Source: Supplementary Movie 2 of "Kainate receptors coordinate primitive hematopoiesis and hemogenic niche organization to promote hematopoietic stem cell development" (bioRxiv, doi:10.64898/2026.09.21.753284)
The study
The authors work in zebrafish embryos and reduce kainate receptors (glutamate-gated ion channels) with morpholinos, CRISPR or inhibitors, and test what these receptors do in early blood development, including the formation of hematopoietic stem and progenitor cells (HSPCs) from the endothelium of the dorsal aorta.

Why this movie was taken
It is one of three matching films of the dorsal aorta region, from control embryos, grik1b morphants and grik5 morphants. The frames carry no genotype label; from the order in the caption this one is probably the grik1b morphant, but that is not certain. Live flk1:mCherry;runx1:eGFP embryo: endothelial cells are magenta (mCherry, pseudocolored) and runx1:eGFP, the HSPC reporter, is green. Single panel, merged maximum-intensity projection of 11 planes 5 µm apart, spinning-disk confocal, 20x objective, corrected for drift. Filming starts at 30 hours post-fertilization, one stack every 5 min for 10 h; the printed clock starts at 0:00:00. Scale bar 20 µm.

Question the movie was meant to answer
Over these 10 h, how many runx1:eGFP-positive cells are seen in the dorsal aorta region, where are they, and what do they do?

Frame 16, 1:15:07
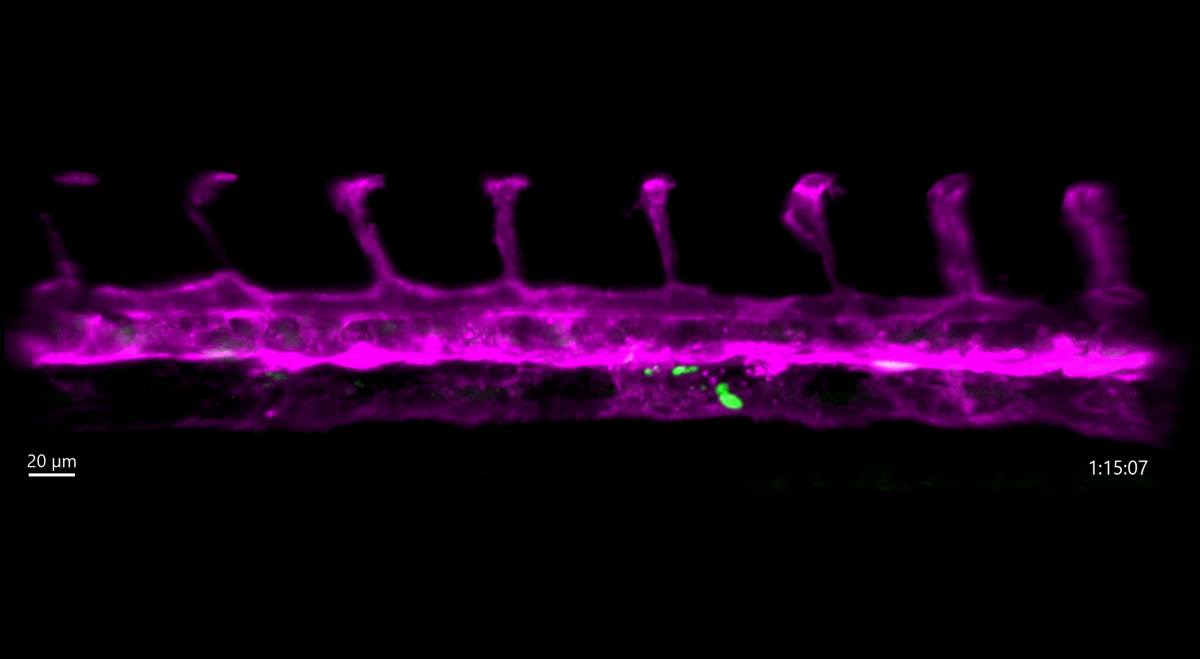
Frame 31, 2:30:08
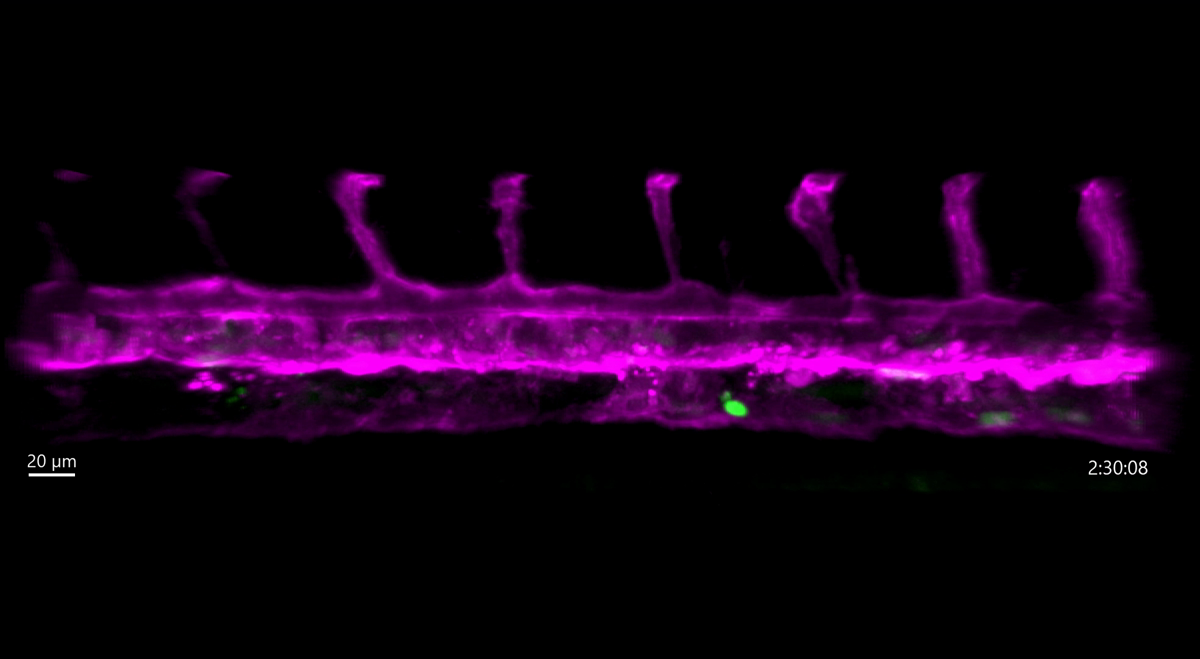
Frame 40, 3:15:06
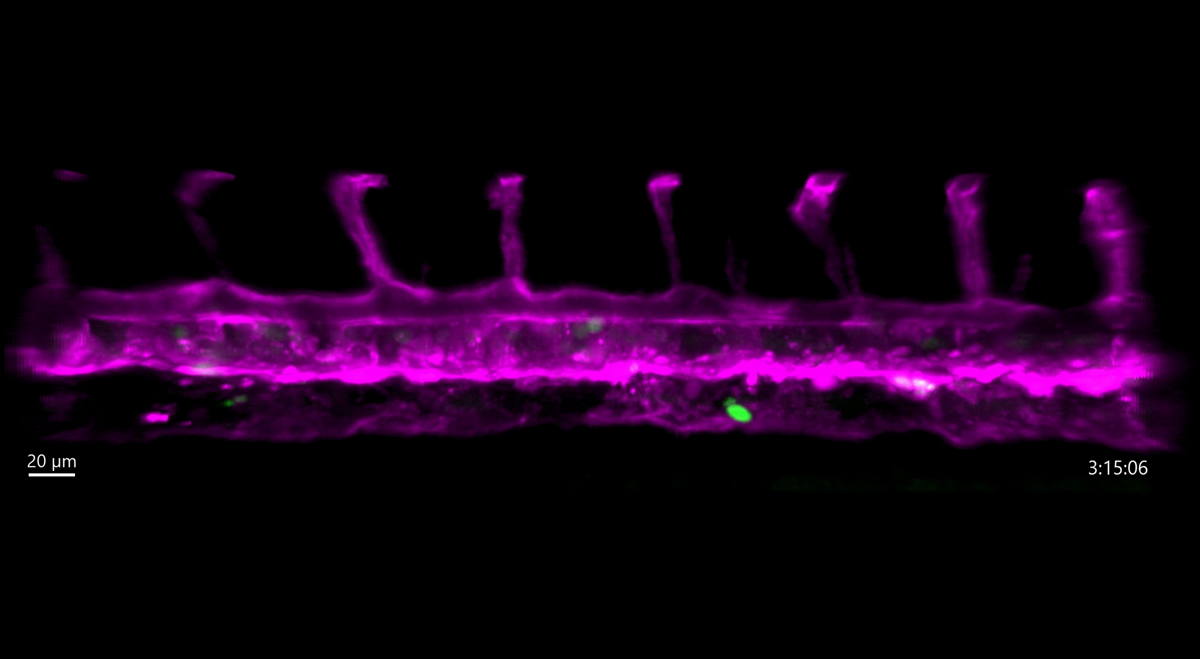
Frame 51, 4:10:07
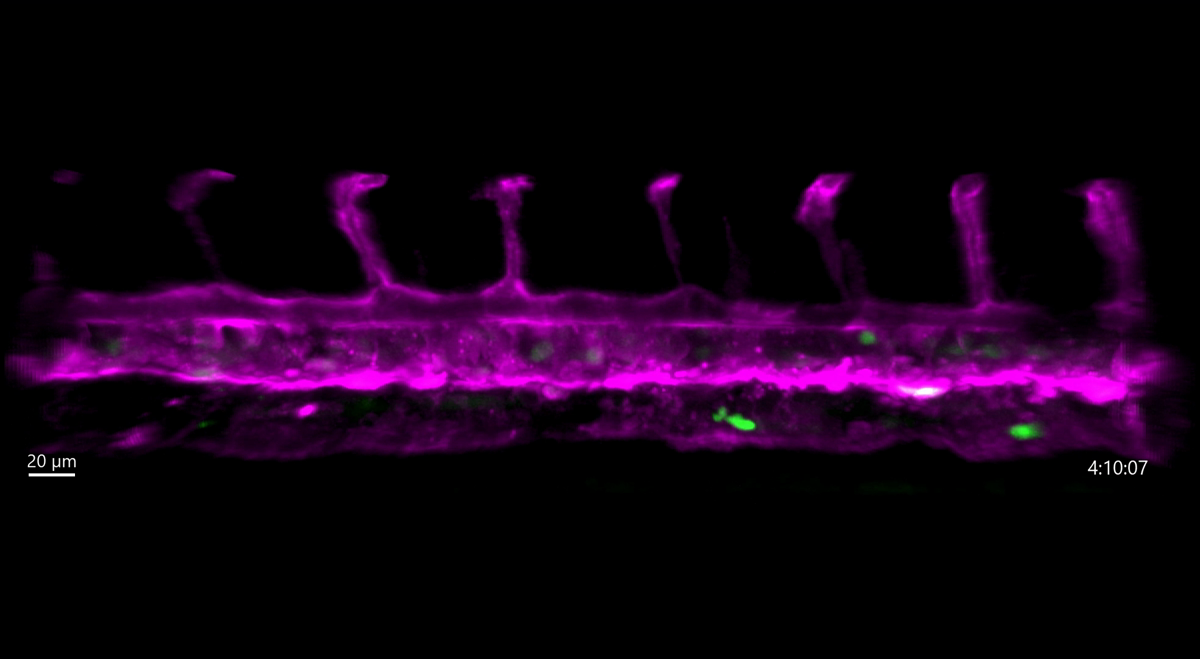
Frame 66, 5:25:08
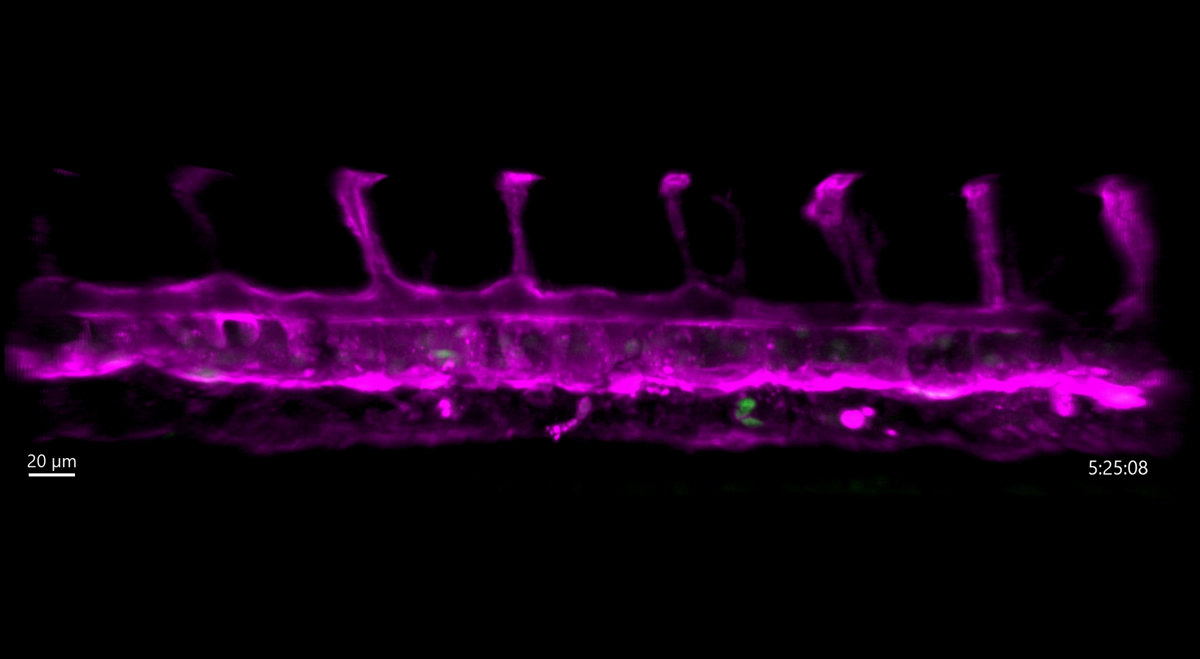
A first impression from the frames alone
A wave of eGFP-negative rounded endothelial bodies on the floor, followed by smoothing. Seen: from about 1:05 the floor becomes beaded with oval mCherry-bright bodies, strongly so at 2:00-4:10, on both the luminal and lower faces. By 5:05-5:25 the floor is a smoother, thinner band. Most of these bodies lack clear eGFP. Notes recorded bumpiness but not its rise and end as one episode. Inference: endothelial cells may be rounding and leaving without switching on the reporter, through failed or runx1-low hemogenic transition, ordinary extrusion or death. They could instead be blood cells or debris sticking to the floor.

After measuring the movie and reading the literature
Aorta floor appears to shed reporter-negative fragments
In one probable grik1b-depleted fish embryo, small red-labelled bodies without the blood stem cell reporter dot the floor of the main artery for a few hours and then thin out, and at one spot a lump of the floor gives way to fragments, which looks more like shedding and local cell death than whole cells leaving.

What cannot be tested comes first: this film has no death, nuclear or macrophage marker, one embryo, an inferred genotype, and companions too saturated to serve as controls (planted-body recall 0.34-0.67). Cause and mechanism are therefore inference. One test also went against the observation: a simple top-hat count sees the luminal bodies decline late (16.6 to 9.9 per frame) but sees no rise (15.5, 16.1).

What is seen: the aortic floor carries small endothelial-label-bright bodies. Counting round bodies only, the luminal face goes from 7 to 19 per frame by 3:20-4:05 and to 6 by about 6 h, at four thresholds, after re-saturating all frames, and with no matching wave near the roof. The fall is solid; the rise is detector-dependent. Bodies are sub-cellular: of 114 luminal detections in six sampled frames, 103 are under 5 um, 2 reach 6 um and 1 is eGFP-positive. Those that could be tracked stay within about 2 um for 40-55 min, but many detections last one frame. "Rounded endothelial bodies without eGFP" is right; "rounded cells" is not.

On the underside, one 94-um stretch stands out. A bright lump at frames 3-5 becomes lobed, and 9-14 spots of about 2-3 um surround it in most frames 7-28, against 4-5 at the start. Neighbouring stretches of the same film hold 2.9-5.6 per frame against 9.7 here. A paler cell-sized body then appears beside the remnants. The likeliest reading is that one or a few endothelial cells fragment there, and that luminal ovals are blebs or stuck fragments. Whole runx1-low cells leaving the wall is poorly supported.

The other two films do not share the timing (0 of 2), but they hold as many bodies at other times, so nothing ties this to kainate receptor loss.

The paper plots only budding HSPCs with this reporter pair (Fig 3g-h; Fig 4d-f). It reports apoptosis, p53 and FoxO signatures and oxidative stress in endothelium at 24 hpf, and no extra TUNEL in tail-niche HSPCs at 72 hpf; floor death was not found tested. Inhibitors at 24-30 hpf did not alter budding at 30 hpf (Fig 4h). The nearest known result is Rab5c loss, with TUNEL-positive hemogenic cells in the ventral aortic wall.

Decisive test: TUNEL or live Annexin V on the floor at 30-36 hpf, control versus morphants and crispants, with mpeg1 and gata1 reporters, single planes, matched unsaturated gain.

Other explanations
(a) Whole runx1-low hemogenic cells rounding and leaving (reader's option): 8%. For: place and time. Against: only 2 of 114 luminal detections reach 6 um. eGFP absence does not exclude hemogenic fate. (b) Blood cells or debris landing on the floor: 13%. For: extra erythrocytes in axial vessels and subaortic space in morphants (Fig 2d-f); 5 min sampling misses landing, so the reader's refuter is not fully tested. Against: sizes too small for whole erythrocytes; no arrival tracks. (c) Macrophages loaded with mCherry: 8% overall, likely for the wandering bright clusters after frame 50. Against as main cause: macrophages are reduced in grik1b morphants at 48 hpf (Fig 4b). (d) Projection overlap, wall texture, contrast or focus change: 12%. For: the second detector sees no rise. Against: separate spheres in dark background and the re-saturation test. (e) Light or mounting damage: about 4%, not separable.

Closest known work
Nearest: PMC7176290 (Rab5c; opened). Morphants lose HSPCs, raise FoxO and apoptosis pathways, and have more TUNEL-positive gfi1+ hemogenic cells in the ventral aortic wall. Differs: another gene, fixed TUNEL on reporter-positive cells; a fragment time course was not in the passages read. PMC7603353 (Marcksl1; opened): overexpression gives apical and basal endothelial blebs, also in the aorta, not in wild type. PMC11136496 (opened): two emergence types of whole cells, and Runx1 interference. PMC6687740 (opened): without Runx1, would-be hemogenic cells stay in the wall. PMC9524573 (opened): macrophages take up HSPC material, rarely endothelium, in the tail niche. From memory only: Kissa and Herbomel 2010, bursting cells in runx1 morphants. Left as new: only a live time course of eGFP-negative, sub-cellular bodies on the aortic floor in one probable grik1b morphant.

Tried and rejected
Blob count with median-filter background returned nothing, replaced. An early crop missed the floor. Floor tracing in other1 jumps between aorta and vein, so its counts are weak. The top-hat count was run as a second detector and came out against the luminal rise; it is kept. The full-length underside count mixes vein texture and wandering clusters and is not main evidence; even in the chosen stretch it returns to 12 at frame 46. Falling saturation as sole cause was tested by re-saturation and not supported. Landing from flow could not be excluded at 5 min.

